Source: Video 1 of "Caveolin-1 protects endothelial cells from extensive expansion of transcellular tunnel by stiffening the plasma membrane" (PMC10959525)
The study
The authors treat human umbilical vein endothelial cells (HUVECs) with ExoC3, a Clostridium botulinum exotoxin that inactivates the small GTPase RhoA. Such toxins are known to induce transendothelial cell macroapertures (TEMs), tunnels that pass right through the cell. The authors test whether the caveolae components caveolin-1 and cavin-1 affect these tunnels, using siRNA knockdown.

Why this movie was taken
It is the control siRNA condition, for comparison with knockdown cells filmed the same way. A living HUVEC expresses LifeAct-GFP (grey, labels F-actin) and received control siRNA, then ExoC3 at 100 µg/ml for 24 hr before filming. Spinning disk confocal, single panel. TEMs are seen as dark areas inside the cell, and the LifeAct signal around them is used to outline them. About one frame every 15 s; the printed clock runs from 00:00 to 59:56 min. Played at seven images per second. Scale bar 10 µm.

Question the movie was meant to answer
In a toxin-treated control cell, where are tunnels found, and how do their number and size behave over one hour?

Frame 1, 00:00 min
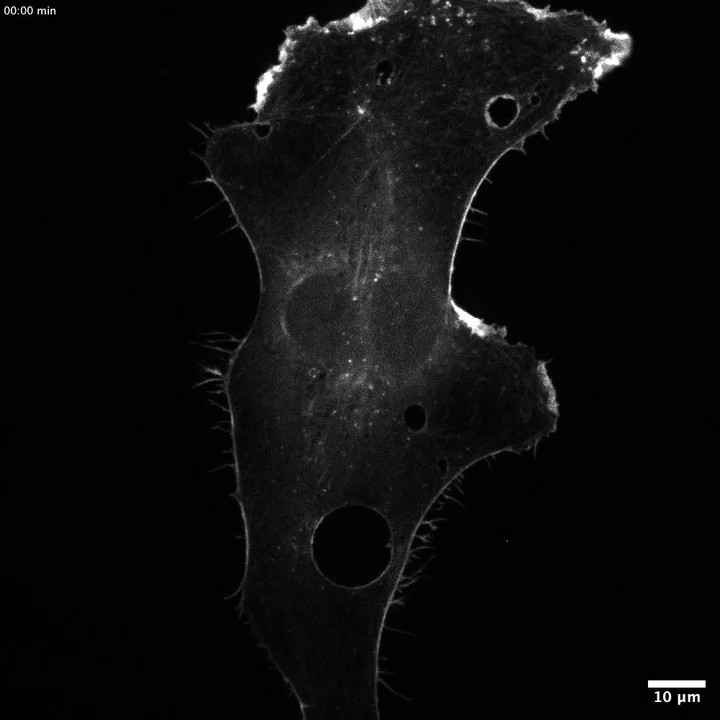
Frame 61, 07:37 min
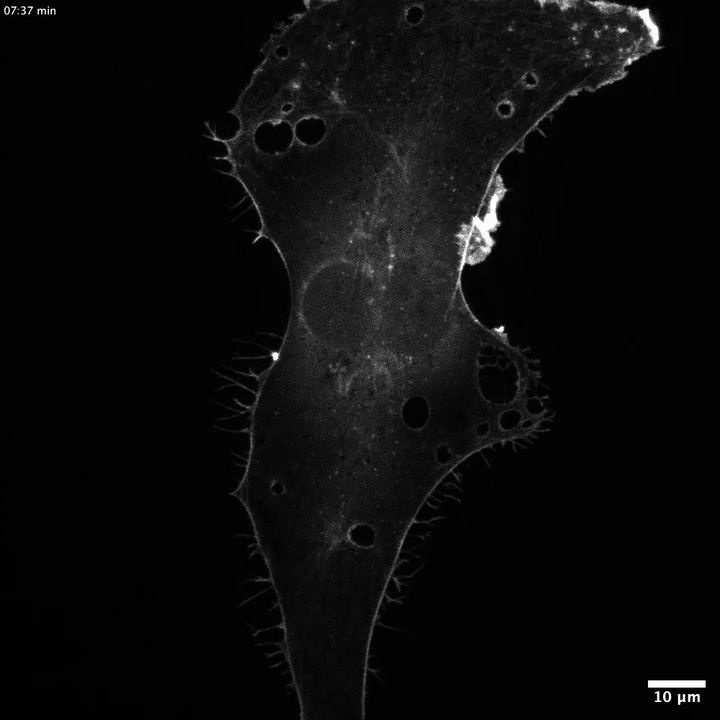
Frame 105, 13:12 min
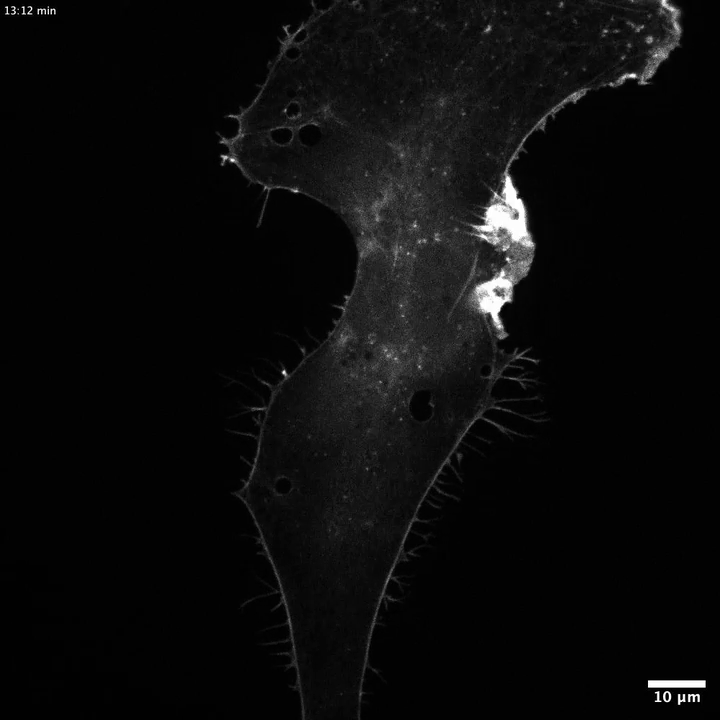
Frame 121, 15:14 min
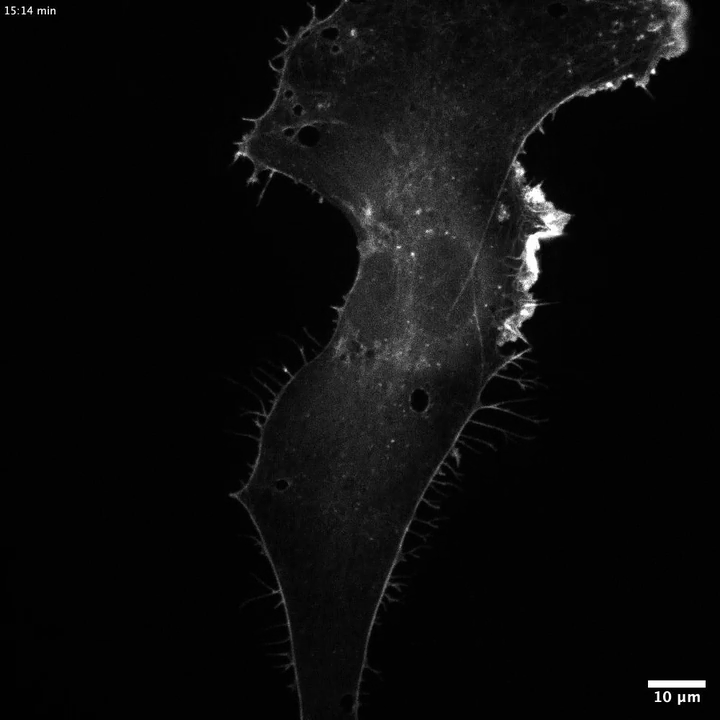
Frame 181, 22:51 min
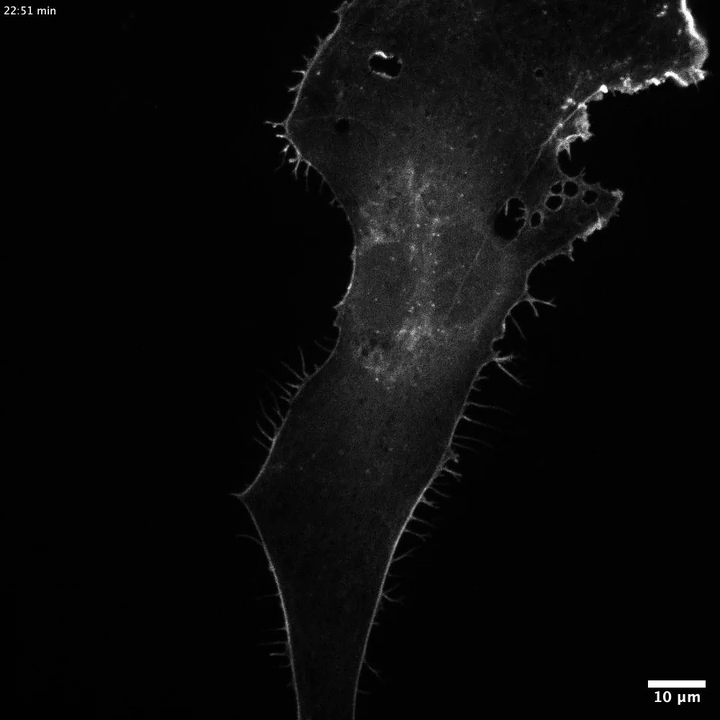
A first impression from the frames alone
The giant tunnel loses area at a nearly constant rate, although its perimeter shrinks several-fold. Rough diameters from the contact sheets are about 14, 13, 11, 9, 6.5, 4.5 and 3 µm at 00:00, 01:31, 03:18, 05:04, 06:36, 07:37 and 08:22. The diameter falls faster as the tunnel shrinks, but diameter squared falls almost linearly until near the end. Uniform actin growth all round the rim would instead give a constant edge speed. Constant area loss is what line tension against friction predicts (edge speed proportional to 1/radius). A fixed-width actin patch filling from one side would also give it. The tunnel stays round. At first its edges move in fairly evenly, then the side with the F-actin haze moves more, so line tension early and one-sided actin filling late is possible. The notes describe steady, actin-driven closure but not this law.

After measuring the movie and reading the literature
Large cell tunnel loses area steadily, then slows
In one toxin-treated vessel-lining cell, a 14 µm hole lost area at a nearly constant rate until about a quarter of it was left, then more slowly as its actin-rich side moved in; the other holes measured follow no single rule.

The giant tunnel in the control cell really does close smoothly, and the first reader's rough sizes were close. Segmentation at every distinct time point gives 144 µm² at the start and 2.6 µm² at 8.6 min. For five minutes the average loss is steady, 20.0 then 19.3 µm²/min, while radius shrinks from 6.8 to about 3.8 µm. Over the upper three quarters of the area the exponent is 0.48, close to constant area loss and better than constant edge speed. This is one tunnel.

The claimed law does not hold for the whole closure. Loss falls to 14 and then 8 µm²/min. Edge speed rises only 1.8-fold while radius falls 4.6-fold, so "speed proportional to 1/radius" fails; a speed rising with time describes the whole curve better. The turn coincides with a change of geometry: early, sectors move in at similar average speeds whatever their actin signal; late, the bottom and left, with the brightest rim, do nearly all the work.

Nor is it general. Of 18 large closures in three cells, 11 prefer constant area loss to constant speed over the upper three quarters, but only five of these have exponents near one half; six lose area faster and faster. Four prefer constant speed. Of 31 whole closures, 21 fit constant speed best. Larger tunnels lose area faster, as the paper's unchanged cycle time already implies.

The mechanism is untested: no inhibitor or membrane marker was filmed. Actin texture converged toward 5 of 5 shrinking tunnels, which resembles cortex drawn in with the rim, whereas Stefani 2017 reports closure by lamellipodia and a non-contractile cable. But convergence persists in the late, one-sided phase, appears round one widening tunnel, and is weakly present in two of five tunnel-free runs. Whole-cell narrowing or measurement bias could account for part of it.

Constant area loss is a known kind of result: epithelial gaps show it (PMC4510701), and friction with line tension is already the framework for these tunnels. The paper's own friction equation, with constant tension alone, would by my derivation accelerate more steeply than seen. Figure 4C contains closing curves but no closing law was found, and this tunnel seems too large to be among its control curves. The Fedorov-Shemesh closure model could not be opened. Overall: a real steady phase in one control tunnel, no general law, and a cause left open.

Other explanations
1. Actin-driven rim advance whose speed ramps up with time (about 30%). For: best whole-curve description of the giant (rms 0.054 µm); most whole closures fit constant speed best (21 of 31). Against: BIC -128 against -139 for b=0.5 over the upper 75%; surrounding texture converging is not what it predicts, if that signal is real.
2. Passive reshaping: the surrounding cell narrows and closes the hole (about 15%). For: sink exceeds tunnel loss; left-side texture moves right about 6 µm; a widening tunnel also reads inward. Against: near-isotropic early closure.
3. Constant line tension against local rim friction (dR/dt proportional to 1/R), the reader's law, throughout (about 5%). For: b=0.48 over the upper 75%. Against: whole curve rejects it (BIC -69 against -162 for free b); rates scale with starting size.
4. Line tension in the source paper's friction law, µR²dR/dt=2σR-T. My derivation: σ negligible and T constant gives b=1/3. Against: b=0.33 fits worse (BIC -17 whole, -104 upper 75%). Residual σ or rising T was not fitted.
5. Fixed-width patch filling from one side from the start. Against: early motion is even round the rim. It fits only the late phase.
6. Segmentation artefact: rejected; three thresholds and the ridge agree.
The remaining 5% or so is for rivals 4-6 and others.

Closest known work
Nearest opened: PMC5490010 (Stefani 2017, passages read). Same toxin system; says tunnels close by lamellipodia-like extensions, not purse-ring contraction; the cable is not contractile; models friction and line tension for opening after ablation. What is left as new: measured closing area curves with a steady phase in one control tunnel, and a provisional inward texture signal.
PMC4510701 (passages read): epithelial gaps lose area near-linearly; purse-string speed depends on curvature, crawling nearly does not. Same kind of regularity, but multicellular.
PMC4309897 (passages read): accelerating gap closure, tension-reinforcement and friction model; multicellular.
PMC8185649 (passages read): WAVE complex enriches at closing tunnels; cites Arp2/3-mediated closure; no area law seen.
Not opened: Fedorov and Shemesh 2017 (PMC5266200, not available to the tool), which models tunnel closure by actin polymerization and may predict these curves; Cochet-Escartin 2014 (PMC3907253) and Maddugoda 2011, known only as citations.

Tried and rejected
First segmentation used a wrong seed and followed background; discarded, redone. Constant area loss as a law for whole closure: rejected. One area-loss rate for all tunnels: rejected. Texture convergence as a signature of the early phase alone: rejected. Single-block drift tracking was replaced by ensemble correlation with a synthetic control and tunnel-free sites. Not runnable here: drug inhibition, membrane marker, a second control cell. All ten searches used; those aimed at tunnel closing kinetics gave only Stefani 2017 and the source paper as directly relevant.

